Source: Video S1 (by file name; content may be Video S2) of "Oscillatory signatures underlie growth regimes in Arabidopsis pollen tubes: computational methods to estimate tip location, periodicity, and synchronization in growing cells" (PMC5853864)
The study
The authors build open-source software to locate the tip of growing cells in kymographs and to analyse fluctuations in growth, cytosolic calcium and proton flux. They apply it to Arabidopsis thaliana (Col-0) pollen tubes growing in vitro.

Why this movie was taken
It is an example recording of one pollen tube, used for tip tracking and for following fluorescence at the tip. The tube expresses the calcium probe YC3.6 (CFP/YFP) under the LAT52 promoter. Only YFP emission is shown, in false colour; the colour scale is not given (presumably blue low, through green and red, to grey highest). YFP alone is not a ratio, so focus changes and bleaching can also alter it. Single panel, 101 frames, 58 by 63 pixels. The paper's imaging was every 4 s, but no clock or scale bar is seen in the supplied frames. Arabidopsis pollen tubes are about 5 µm wide.

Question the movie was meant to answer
How do the position of the tube tip and the YFP signal behave over time?

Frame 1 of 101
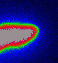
An Arabidopsis pollen tube is a single cell that elongates only at its dome-shaped apex, where vesicles delivered along actin fuse and supply new membrane and soft, pectin-rich wall. Turgor stretches this young wall, while the older wall of the shank is stiffer and holds the tube's width. In growing pollen tubes generally, calcium enters through channels at the apex and builds a steep tip-focused gradient, which helps regulate actin and exocytosis and often fluctuates along with growth rate. The cytosolic probe YC3.6 senses this ion: calcium binding draws CFP and YFP together, so energy transfer raises YFP emission. The movie will test how tip position and this emission vary together.

Here the tube has an intact, rounded apex and a shank filled with probe, with no sign of bursting or leakage. The dome is lopsided, one flank sloping back more gradually than the other, which might reflect slightly off-axis growth or a tilted tube. YFP is strongest through the shank core and weakens toward the margins and apex, probably because the cell is thinner there. The core looks uniform, perhaps from a saturated display, so no tip-high calcium gradient can be read. One frame also cannot show whether the tube is growing.

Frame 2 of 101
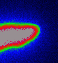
The apex moves slightly forward in this one interval, as expected if turgor is stretching the soft wall at the dome while vesicle fusion adds new membrane and pectin. The step is only about one original pixel. If the tube is near 5 µm wide and frames are 4 s apart, that would be a few tenths of a micrometre, a plausible rate for Arabidopsis pollen tubes but too small to trust from a single pair of frames.

The advance is clearest at the foremost, steeper side of the dome; the sloping flank and the shank margins hold nearly still. That fits local expansion at the apex better than the whole cell drifting, although slight drift or tilt is still possible.

The cytosol follows the advancing wall: the strong YFP zone keeps its shape and still stops short of the apex. Its ragged edge changes no more than noise, so there is no sign of a calcium change.

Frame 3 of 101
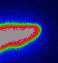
The tube is elongating by tip growth: the apex advances again in the same direction, by about one and a half original pixels, slightly more than before. Two successive steps with the shank margins nearly still make drift less likely and local yielding of the apical wall to turgor more likely. Assuming a 5 µm width and 4 s frames, this is roughly 0.3 µm per interval, but two steps cannot show whether growth is speeding up or oscillating.

The dome moves out mainly at its foremost, steeper side and less along the sloping flank, so its lopsided shape persists. Exocytosis and wall softening are probably concentrated there.

The strongest YFP zone also moves forward, but slightly less than the apex, leaving a marginally wider weaker cap. That lag is within about a pixel, so noise, thickness or focus could explain it; it does not show calcium falling at the tip.

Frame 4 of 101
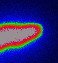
The tube keeps elongating while its dome begins to blunt. The foremost wall gains roughly 0.3 µm if the tube is 5 µm wide, and the dome's steeper shoulder advances about as far, while the sloping flank falls behind only progressively with distance from the tip; the shank margins barely move. Turgor is thus stretching a rather wide apical zone rather than one point, perhaps because exocytosis and wall softening are spread across the dome. The front of the dome keeps its heading, so this is not steering.

The strongest YFP zone advances slightly further than the apex along the axis, so the lag noted in frame 3 stops growing and may begin to close. YC3.6 emission near the tip has therefore risen slightly. Calcium may have increased there, but a blunter dome also puts more cytosol behind the apex, and focus or noise could contribute. One such step cannot establish an oscillation or link calcium to growth.

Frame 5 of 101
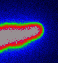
The tube keeps elongating, and YFP emission rises just behind the apex for a second interval. The tip advances about as far as before (about 0.3 µm on the earlier assumptions), while the strongest YFP zone moves forward about twice as far and extends into the dome, so the weaker cap narrows clearly. The shank does not brighten noticeably with it, and its strong zone even thins slightly along the steeper side, so a uniform change in illumination or expression is unlikely. Calcium may be rising locally through entry at the apex, but YFP alone cannot exclude the tip coming into better focus or a thicker layer of cytosol there.

The dome becomes blunter still: its steeper-side shoulder moves outward nearly as far as the tip moves forward, and the foremost point keeps its place on the dome. The wall is therefore yielding over a broad apex, perhaps because exocytosis is less tightly focused, and the thicker dome this builds could itself raise the YFP signal there.

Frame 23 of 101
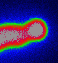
The tube has stopped elongating after swelling at its apex, and its YFP signal has begun to pulse. Just after frame 5 the advance fell to about a third of its former rate, and to nearly nothing by about frame 18, for a total gain of about 0.8 µm. Until about frame 14 the dome expanded almost equally forward and sideways, most on the steeper side, forming a bulb wider than the neck behind it. Turgor thus stretched apical wall in every direction, probably because exocytosis and wall softening had spread beyond the tip.

The shank emission, nearly steady during fast growth, began to fluctuate as the tube slowed, with clear rises at frames 14–15, 18 and 21. The pulse at 21 lifted the bulb margin by about 16%, the neck by 13% and the shank by 8%, then subsided without moving the tip. A tip-weighted rise that starts with the slowdown fits repeated calcium pulses better than unsteady illumination, although YFP alone is not proof. In Arabidopsis tubes, oscillations have been associated with slow or stopped growth (PMC5853307). Between pulses the bulb stays strong while neck and shank weaken, which its greater thickness may exaggerate.

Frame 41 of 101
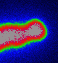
The tube remains stalled, and its bulb is beginning to shrink rather than merely ceasing to widen. The apex holds until about frame 32 and then slips back by roughly 0.1 µm overall, while the steeper shoulder draws in by about 0.4 µm. Shank and neck margins hold, and frames 23 and 41 are similarly dim, so neither drift nor dimming explains it. Exocytosis has probably slowed and pectin, known to stiffen as it is de-esterified and cross-linked by calcium, may have set, but stiffening alone would not draw the outline inward; falling turgor might. The cell remains intact, with no sign of leaking cytosol.

YFP keeps pulsing without moving the tip, with peaks at frames 25, 29, 32, 37 and 40, mostly three to five frames apart (about 12–20 s at the published rate). Bulb, neck and shank rise together at this sampling, but not equally: the bulb margin gains 11–16% and the shank 6–13%. Evenly varying illumination would not favour the bulb, and the glow outside rises too, which argues against simple refocusing. Repeated calcium pulses remain the likelier reading, although a ratio is needed to confirm them. Between pulses the bulb stands out less from the neck than before, perhaps because it is thinner or its calcium has eased.

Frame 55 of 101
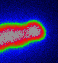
The tube remains stalled, and its bulb keeps contracting: over fourteen intervals the apex draws back by about 0.3 µm and the steeper shoulder by about 0.4 µm, while the sloping flank and the shank margins hold. Signal level does not explain this, since the retreat also appears when equally dim moments are compared, and bleaching is unlikely because the shank margin returns to the same level between pulses. The bulb wall may be relaxing as turgor eases, or the protoplast may be drawing in. The cell stays intact.

YFP continues to pulse, with peaks at 42, 45, 51 and 54 and a weaker rise near 47–48, so the interval is about two to four frames (8–16 s at the published rate). The bulb margin rises by 12–16% and the shank by only 5–9%, with the tip unmoved. Such a tip-weighted, recurring rise fits calcium pulses in a non-growing tube better than illumination, although sampling this close to the pulse length cannot show where each begins. The oscillation is not linked to elongation: it runs on while the apex slowly retreats.

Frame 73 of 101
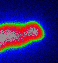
The tube has not resumed growth over these eighteen intervals, and the bulb has contracted a little further. The apex lies about 0.3 µm behind its frame 55 position, and the shoulder between the bulb's widest part and the tip has drawn in similarly and flattened. Even the frame 71 surge does not bring the apex forward again, so dimming is an unlikely cause of the retreat. Neck and shank margins stay in place, so the whole cell has not drifted; the apical wall may be relaxing as turgor eases, the protoplast may be drawing in, or the apex alone may be tilting. The cell stays intact, with no sign of leakage.

YFP pulses have become more widely spaced, peaking at frames 58, 62, 66 and 71, four to five frames apart (16–20 s at the published rate). Each fills shank, neck and bulb together, but the bulb margin gains 16–21% and the shank 10–12%, with the tip unmoved. This again fits repeated, tip-weighted calcium pulses better than changing illumination, though one emission channel cannot prove it. Between pulses the shank margin holds its level while the bulb weakens, which argues against general bleaching and leaves thinning of the bulb or lower resting calcium there.

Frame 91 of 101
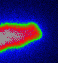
The tube has still not resumed growth, and its bulb is contracting faster. The tip cytosol now lies about 0.5 µm behind its frame 73 position (if the tube is 5 µm wide), and most of the dome has drawn in by nearly as much. The tip stays back even at frame 90, when emission surges, while the neck and shank margins hold, so dimming or whole-cell drift is unlikely. YC3.6 marks cytosol: wall and protoplast may be relaxing together as turgor falls, or the protoplast may be pulling away from an unseen wall. An apex tilting is another possibility. No leakage is seen.

YFP goes on pulsing, at frames 75, 79, 83, 86 and 90, three to four frames apart, and some pulses build over two frames before falling abruptly. The bulb margin still rises more than the shank, which fits calcium pulses continuing in a tube that is withdrawing rather than growing. Beneath the pulses, the bulb is weaker relative to the shank than at frame 73. A thinner or defocused bulb could explain that, as could lower tip calcium.

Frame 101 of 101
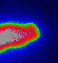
The tube ends the movie without resuming growth, and its apical cytosol is withdrawing at the fastest rate yet. The tip lies about 0.4 µm behind its frame 91 position (if the tube is 5 µm wide), about twice the rate seen between frames 41 and 91, and it is still drawing back in the last frames. The swollen flank has moved in by about 0.1–0.2 µm. Neck and shank margins hold, so the change stays local to the bulb.

The cytosol has now lost about nine-tenths of the length it gained and ends within about 0.2 µm of where its tip began. Wall relaxation as turgor falls might account for this, but so might the protoplast withdrawing from its wall, or tilt; without a wall marker these cannot be separated.

YFP still pulses, at frames 93, 96, 98 and 100, so the spacing has shortened to two or three frames. The bulb and shank margins rise together, by 10–14% and 5–10%, with no advance of the tip. Pulses this close to the sampling limit may be mistimed, but they show that the oscillation continues without elongation. Between them, the bulb is clearly weaker than the shank.

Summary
A pollen tube elongates when turgor stretches the soft apical wall while exocytosis adds membrane and pectin; in growing tubes generally, a tip-high calcium gradient helps direct this. Here the tube elongated steadily in frames 1–5, at roughly 0.3 µm per 4 s (if the tube is 5 µm wide and the published timing applies). It then slowed abruptly, and by about frame 14 the apex had expanded almost equally forward and sideways into a bulb wider than its neck, probably because wall yielding spread beyond the tip. It stalled by about frame 18, having gained about 1.9 µm, and growth never resumed. From about frame 32 the apex drew back, gradually faster, until frame 101 (about 400 s), losing about nine-tenths of the gain while shank and neck margins held. As growth slowed, YFP began to pulse every two to five frames and did so to the end. No leakage was seen. This matches the description of the paper's second video (retracting cytosol, negative growth estimates, calcium spikes); the paper's other file carries the drawn tip trace described for the first.

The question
Largely answered for position: advance (frames 1–5), swelling and slowing (6–18), stall (to about 32), then accelerating retreat. YFP behaved in two ways. Pulses (such as at frames 21, 37, 40, 71 and 98–100) were nearly absent from the shank during fast growth and recurred about every 8–20 s after it slowed, without moving the tip. Twenty-four of them lifted the bulb margin by about 15%, the neck by 12% and the shank by 9% on average. Their onset with the slowdown and their weighting to the bulb fit the authors' calcium spikes better than illumination or focus, although YFP is not a ratio and the core is saturated. More slowly, the tip–shank pattern changed: the strong zone filled the bulb at frame 23, with a weaker neck, but by 101 it lay mainly in the shank. The oscillation was thus not coupled to bursts of elongation, in line with the commentary on this study, which reports oscillations in slow or stopped tubes (PMC5853307).

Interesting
1. Pulsing began as elongation failed (frames 9–18). Calcium entry may become pulsatile when polarity or steady secretion is lost, or the pulses may follow from the stall. The order is fairly clear, the cause a guess. CFP/YFP ratios sampled every second or faster, from unsaturated data, would show whether each pulse starts at the tip.

2. The bulb mostly shrank back (frames 32–101). Falling turgor could let an elastically stretched wall recoil, or the protoplast could withdraw from its wall, as the authors' term "cytosol retracting" suggests; tilt is less likely. I am sure of the retreat, unsure of the mechanism. A wall stain with a membrane marker, in three dimensions, would separate these, and osmotic shifts would test whether the bulb is elastic.

3. The resting tip–shank YFP pattern reversed between frames 23 and 101 while the shank margin kept its level between pulses, so neither bleaching nor uniform illumination explains it. Tip calcium may have fallen after the stall, but a thinning or defocused bulb is equally plausible. A calcium-insensitive control would decide.

